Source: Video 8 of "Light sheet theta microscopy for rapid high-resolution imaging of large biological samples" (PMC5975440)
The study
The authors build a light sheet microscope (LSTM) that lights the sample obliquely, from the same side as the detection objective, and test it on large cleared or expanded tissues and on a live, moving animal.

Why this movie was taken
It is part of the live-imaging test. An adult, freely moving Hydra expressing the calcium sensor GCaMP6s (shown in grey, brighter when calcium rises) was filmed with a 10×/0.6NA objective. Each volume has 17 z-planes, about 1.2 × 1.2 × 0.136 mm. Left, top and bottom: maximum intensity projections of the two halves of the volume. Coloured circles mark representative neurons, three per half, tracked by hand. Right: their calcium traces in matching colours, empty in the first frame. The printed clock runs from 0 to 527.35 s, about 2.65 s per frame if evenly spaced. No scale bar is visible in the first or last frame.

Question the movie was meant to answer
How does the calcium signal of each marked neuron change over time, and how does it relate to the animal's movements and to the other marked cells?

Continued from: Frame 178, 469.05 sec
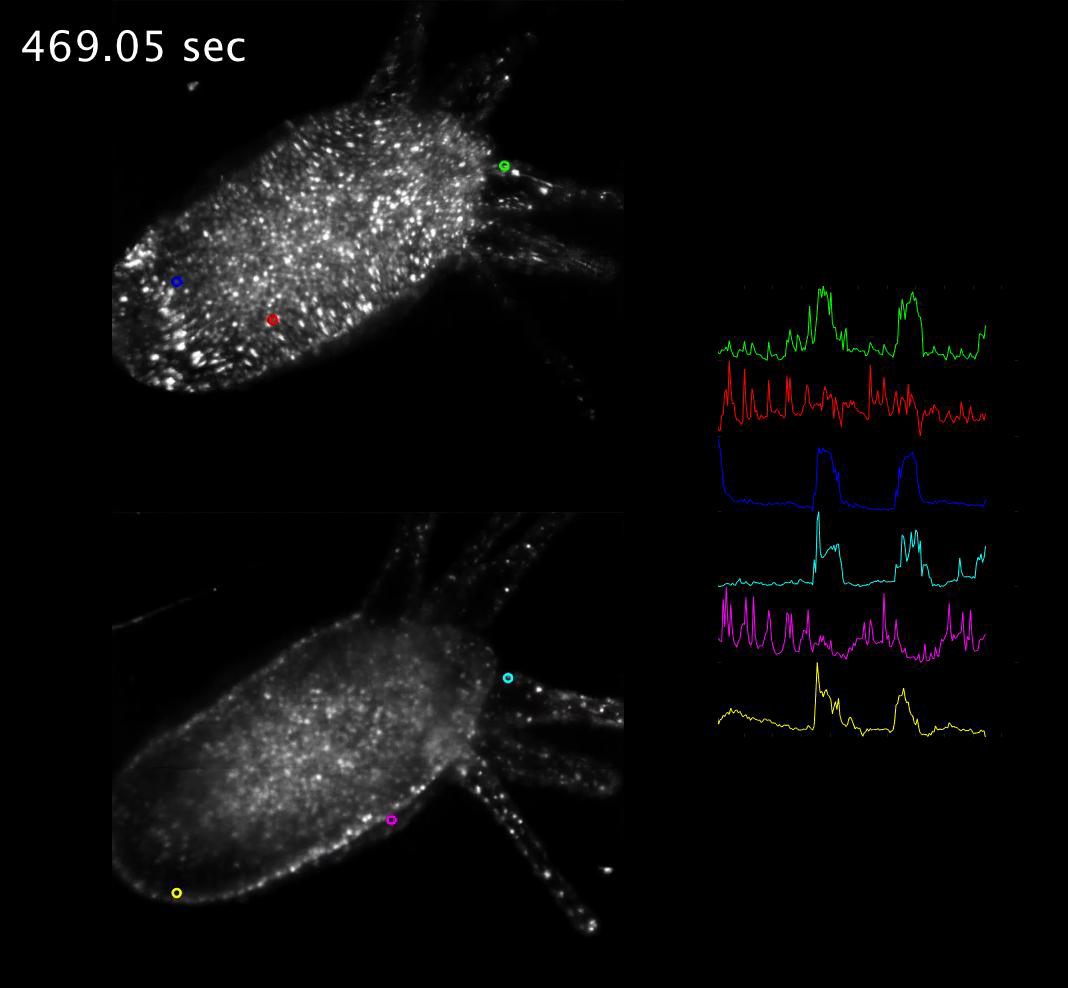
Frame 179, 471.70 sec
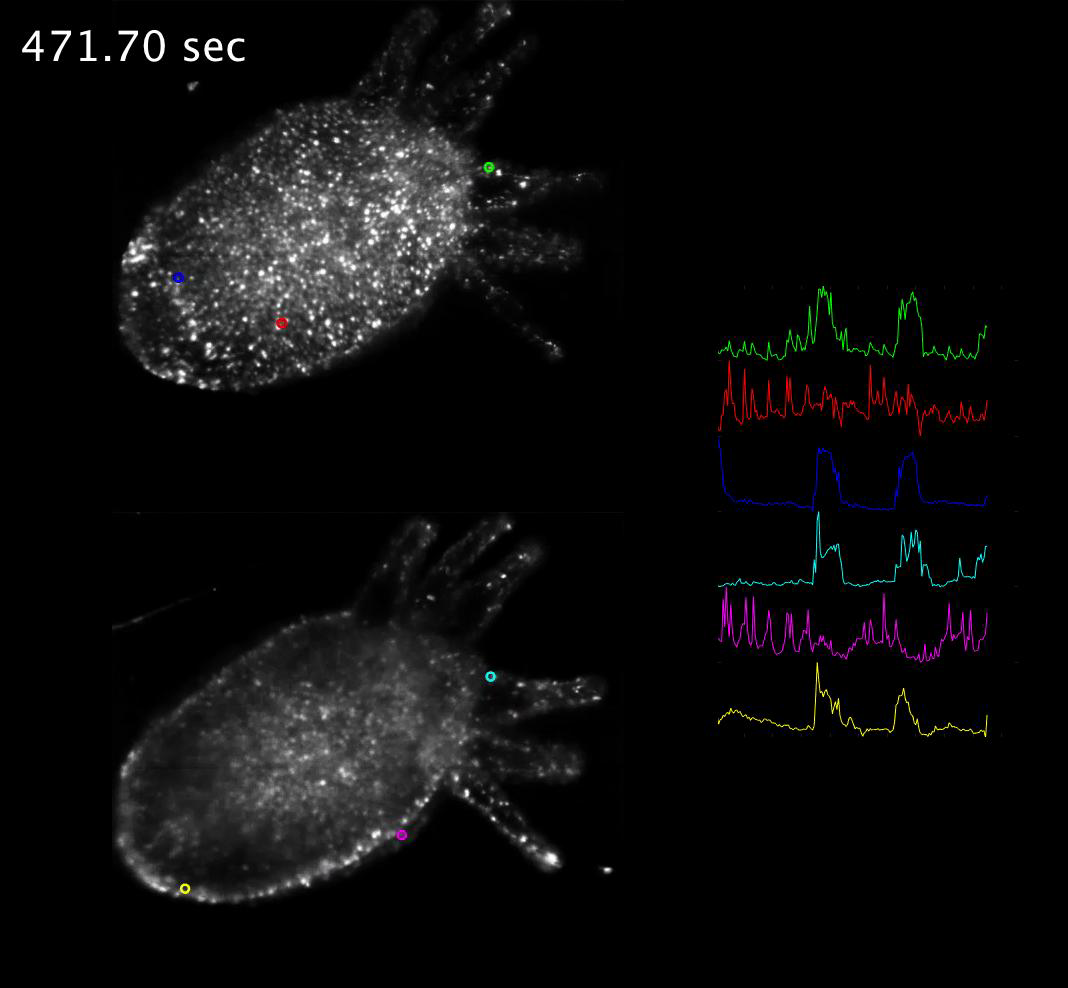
The third contraction is now clearly under way, confirming that the flash at 469 s marked its onset. The aboral end is back in view, and the column is modestly shorter and wider. The tentacles again retract far more, the lower one losing about a third of its length, probably because their longitudinal muscle responds faster.

The contraction-burst network has now recruited the marked aboral cells, as at the second onset: the aboral margin cell reaches about a quarter of its range, while the aboral cell rises only slightly. The aboral wall brightens in the second half-volume even as the flash partly fades in the first. The margin cell's one-volume delay is therefore probably due partly to scan order, with the second half sampled before the flash began. Both tentacle-base cells stay raised, with the once-quiet one's marker still doubtful.

The mid-body cell rises modestly and the margin cell nearer the tentacles strongly. Because this repeats the second onset, chance coincidence now looks less convincing; linked input between networks or movement through the scan could explain it.

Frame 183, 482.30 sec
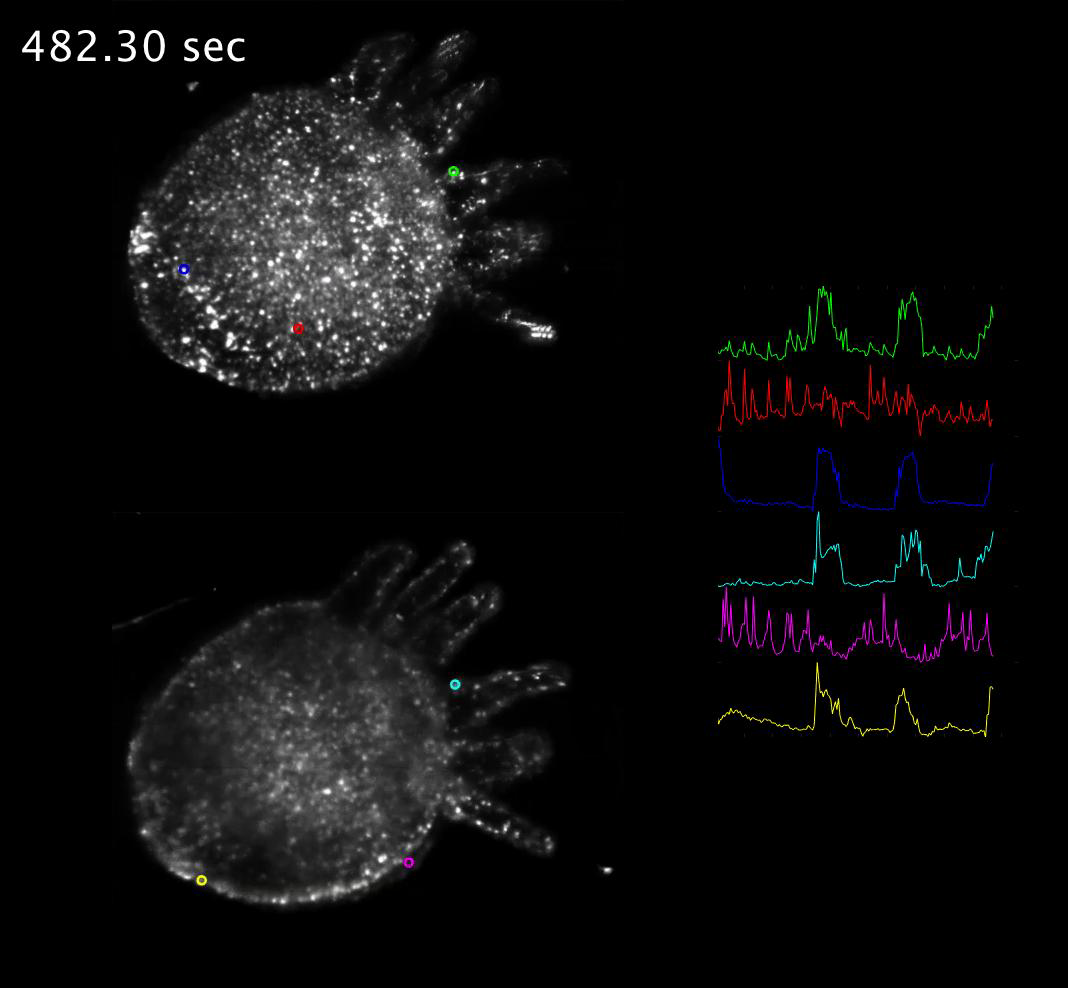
The third contraction deepens until the column is nearly round, about 13 s after its onset flash and so at much the same pace as the second. Most shortening and widening is done by about 480 s, after which it continues more slowly. The aboral cells stay partly faded until about 477 s and brighten strongly again by 480–482 s, consistent with repeated contraction-burst firing that keeps longitudinal muscle active. The tentacles are carried back with the column, and the lower one shortens further.

The aboral cell climbs to about two-thirds of its range, and the aboral margin cell reaches about its second-contraction peak. The tentacle-base cell recruited in both earlier contractions is visibly bright again, so its contraction-linked input now looks consistent. The once-quiet one also rises, but its marker remains off clear tissue.

The mid-body cell and the margin cell nearer the tentacles fall back as crowding increases, so compression cannot explain their onset rise. A brief linked input followed by quiet now fits two contractions, though the margin marker sits slightly outside the body wall.

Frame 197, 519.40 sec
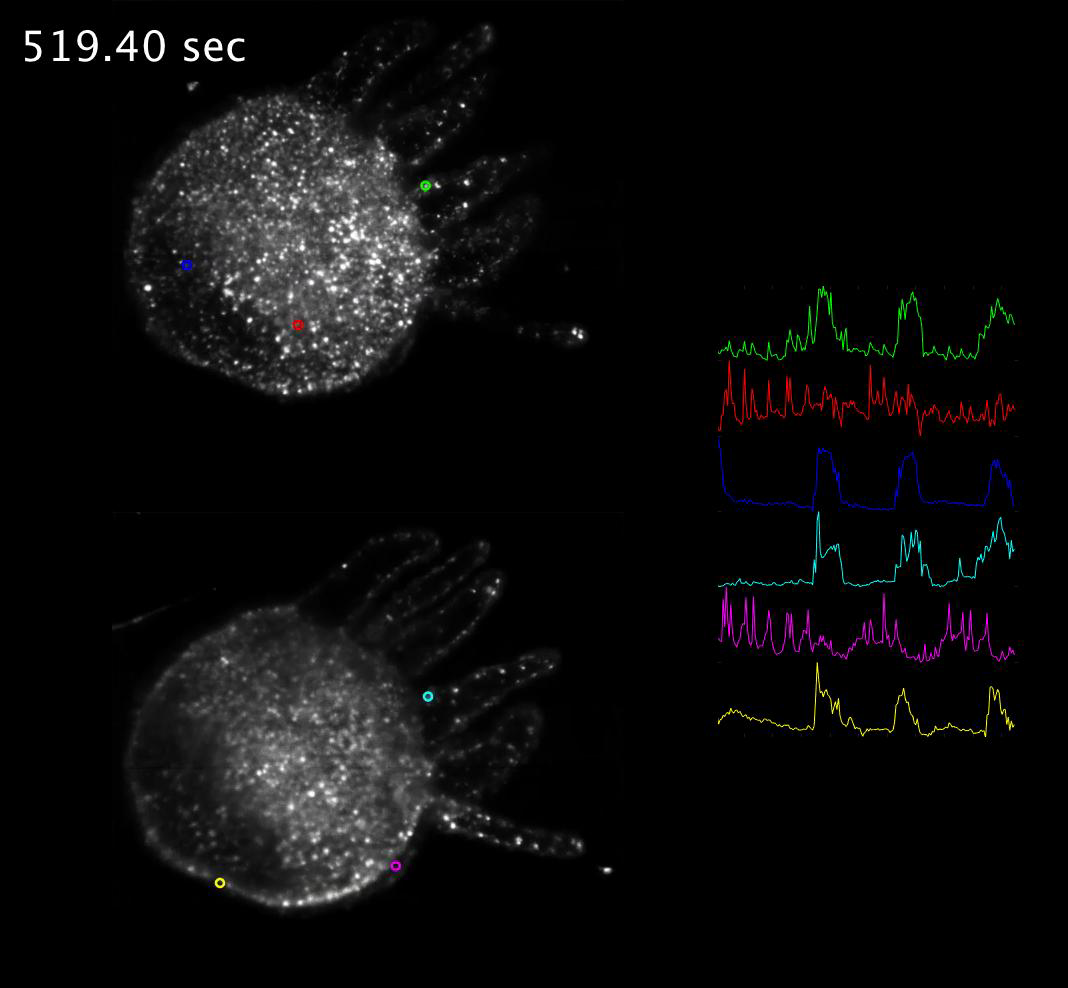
The polyp holds its third contraction for about as long as the first two, then contraction-associated firing shuts off, probably ending the drive to longitudinal muscle. Cells around the aboral end stay bright until about 506 s, fade by 514 s and are mostly dark by 519 s, while the column is still nearly round. Loss of calcium therefore again precedes visible column relaxation. In each contraction the aboral signal falls to half about 32–37 s after the onset flash and is mostly gone by 40–48 s, suggesting that the network sets burst duration as well as onset.

The column's oral end creeps aborally while firing continues, and the tentacles visibly extend by 514–519 s, relaxing first as before. The aboral cell peaks near 490 s and falls close to baseline, as does the aboral margin cell. The tentacle-base cell recruited in all three contractions declines more slowly and remains raised as its tentacle extends; the other stays partly raised too, with its marker still doubtful.

The mid-body cell has a modest peak near 495 s, but the margin cell nearer the tentacles stays low, so their shared rhythm is again absent during sustained contraction.

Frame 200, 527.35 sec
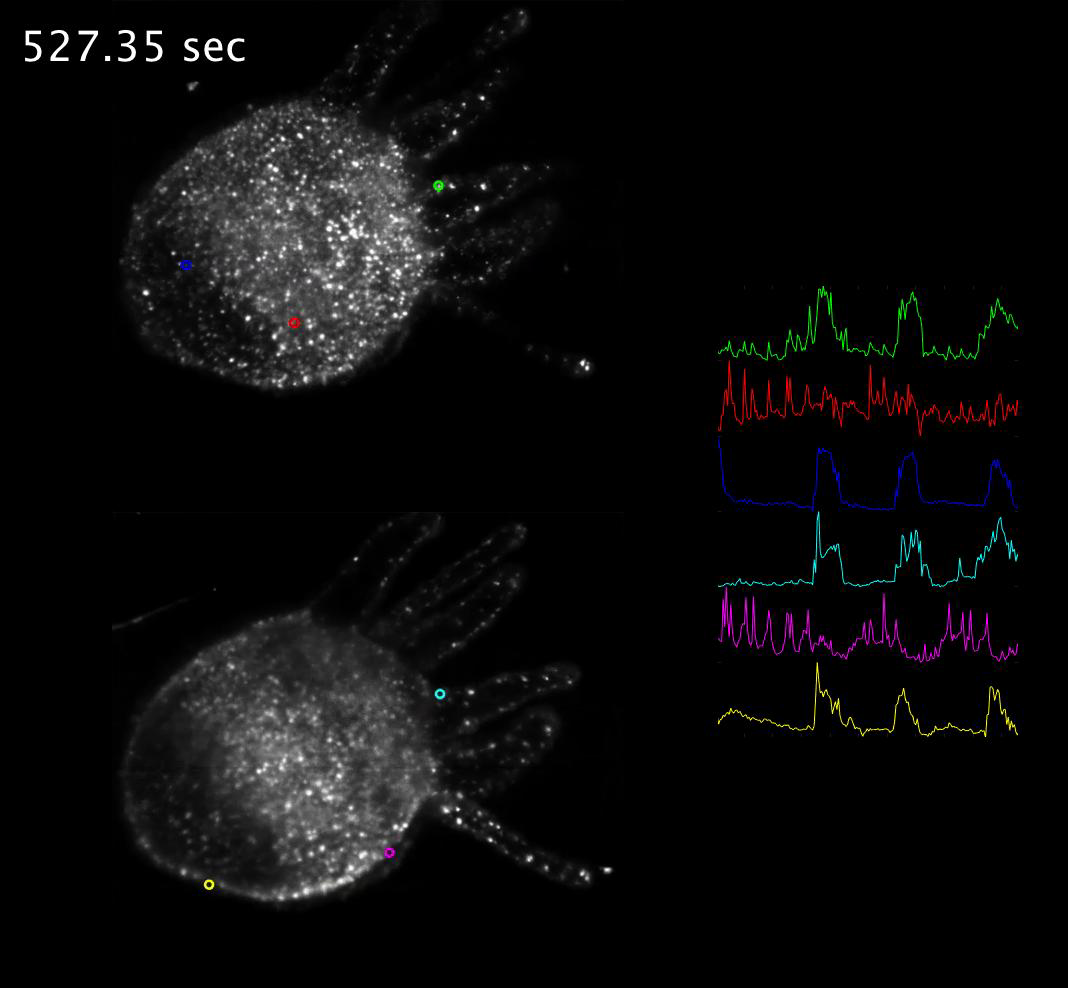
The polyp starts to relax its column only now, with contraction-associated firing already off, completing the same order for a third time: neurons fall quiet, tentacles extend, then the column lengthens. The column goes from nearly round to slightly longer and narrower, gradually from about 522 s, as its oral and aboral ends move apart and its sides draw in. This probably reflects longitudinal muscle relaxing, perhaps with circular muscle squeezing. The tentacles keep extending and the lower one bends aborally.

The aboral cell stays at baseline and the aboral margin cell near it. Both tentacle-base traces remain partly raised, so their signal does not switch off with the aboral cells, though one marker is still beside clear tissue. The mid-body cell and the margin cell nearer the tentacles show no shared peak, so this early lengthening again begins without the slow rhythm.

Across the movie, the aboral cells track contraction reliably; the rhythm pair peaks mainly between contractions, with its role in movement unresolved.

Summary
Hydra's nerve net drives epithelial muscle that shortens the body column and tentacles. The polyp opened short and lengthened mostly within 30 s as the aboral cell dimmed, probably recovering from an earlier contraction. Until about 161 s the column stayed extended while the mid-body cell and the margin cell nearer the tentacles peaked together, later about every 30 s.

Three contractions followed, with many aboral cells flashing at 169.6, 310 and 469 s. Fading and re-brightening within each suggest pulsed firing, probably by contraction-burst neurons. Before the third flash, one tentacle and the markers at its base brightened first. The tentacles retracted quickly, and the column rounded over the following tens of seconds. Aboral brightness fell to half about 32–37 s after each flash and was mostly gone by 40–48 s. Each time the tentacles were extending before the column visibly lengthened, by 228, 368 and 522–527 s.

The shared rhythm returned at 267 and 291 s, but only tentatively after the second contraction. The last frame shows a third relaxation just beginning.

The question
The movie answers this partly. It clearly shows that the aboral cell and aboral margin cell rise with all three contractions and fall before column relaxation (traces at 527.35 s; bodies at 174.90, 310.05 and 469.05 s). The tentacle-base cell in the first half-volume also rises each time. The other does too, but its marker often lies off clear tissue, and both sit at the base of the same tentacle, within about 30 µm side to side, so they do not sample separate tentacles. The mid-body cell and the margin cell nearer the tentacles share peaks mainly between contractions, with weaker agreement later. Network identity, firing order within 2.65 s and causation remain unresolved. The second half-volume is probably scanned before the first, so short lags between halves are unreliable. Six hand-tracked cells, tissue motion and cell crowding limit the comparison.

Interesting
1. Column lengthening lags the loss of aboral calcium signal, while tentacles extend earlier; the column also seems to narrow just before it lengthens. Column muscle may relax slowly, or need circular muscle or fluid pressure to lengthen. I am fairly sure of the order, not the cause. Imaging muscle and neuronal calcium together, faster, would test it.

2. The rhythm pair rises at the second and third contraction onsets, then shows no clear shared rhythm while contraction holds. The contraction network may briefly excite and then suppress it. My confidence is low to moderate, because tissue moves at onset. Whole-net tracking with a calcium-insensitive reference, plus selective activation of contraction-burst neurons, would test this.

3. One tentacle-base cell makes small rises with the rhythm and large ones with contraction, and rises before the third flash. It may receive input from both networks, which earlier work describes as separate (PMC10942621), or belong to neurons around the tentacle base that can fire ahead of the body circuit (PMC8144215). My confidence is low, since a neighbouring cell could enter its marker. Sparse labelling, faster imaging and ablation of either network would tell these apart.

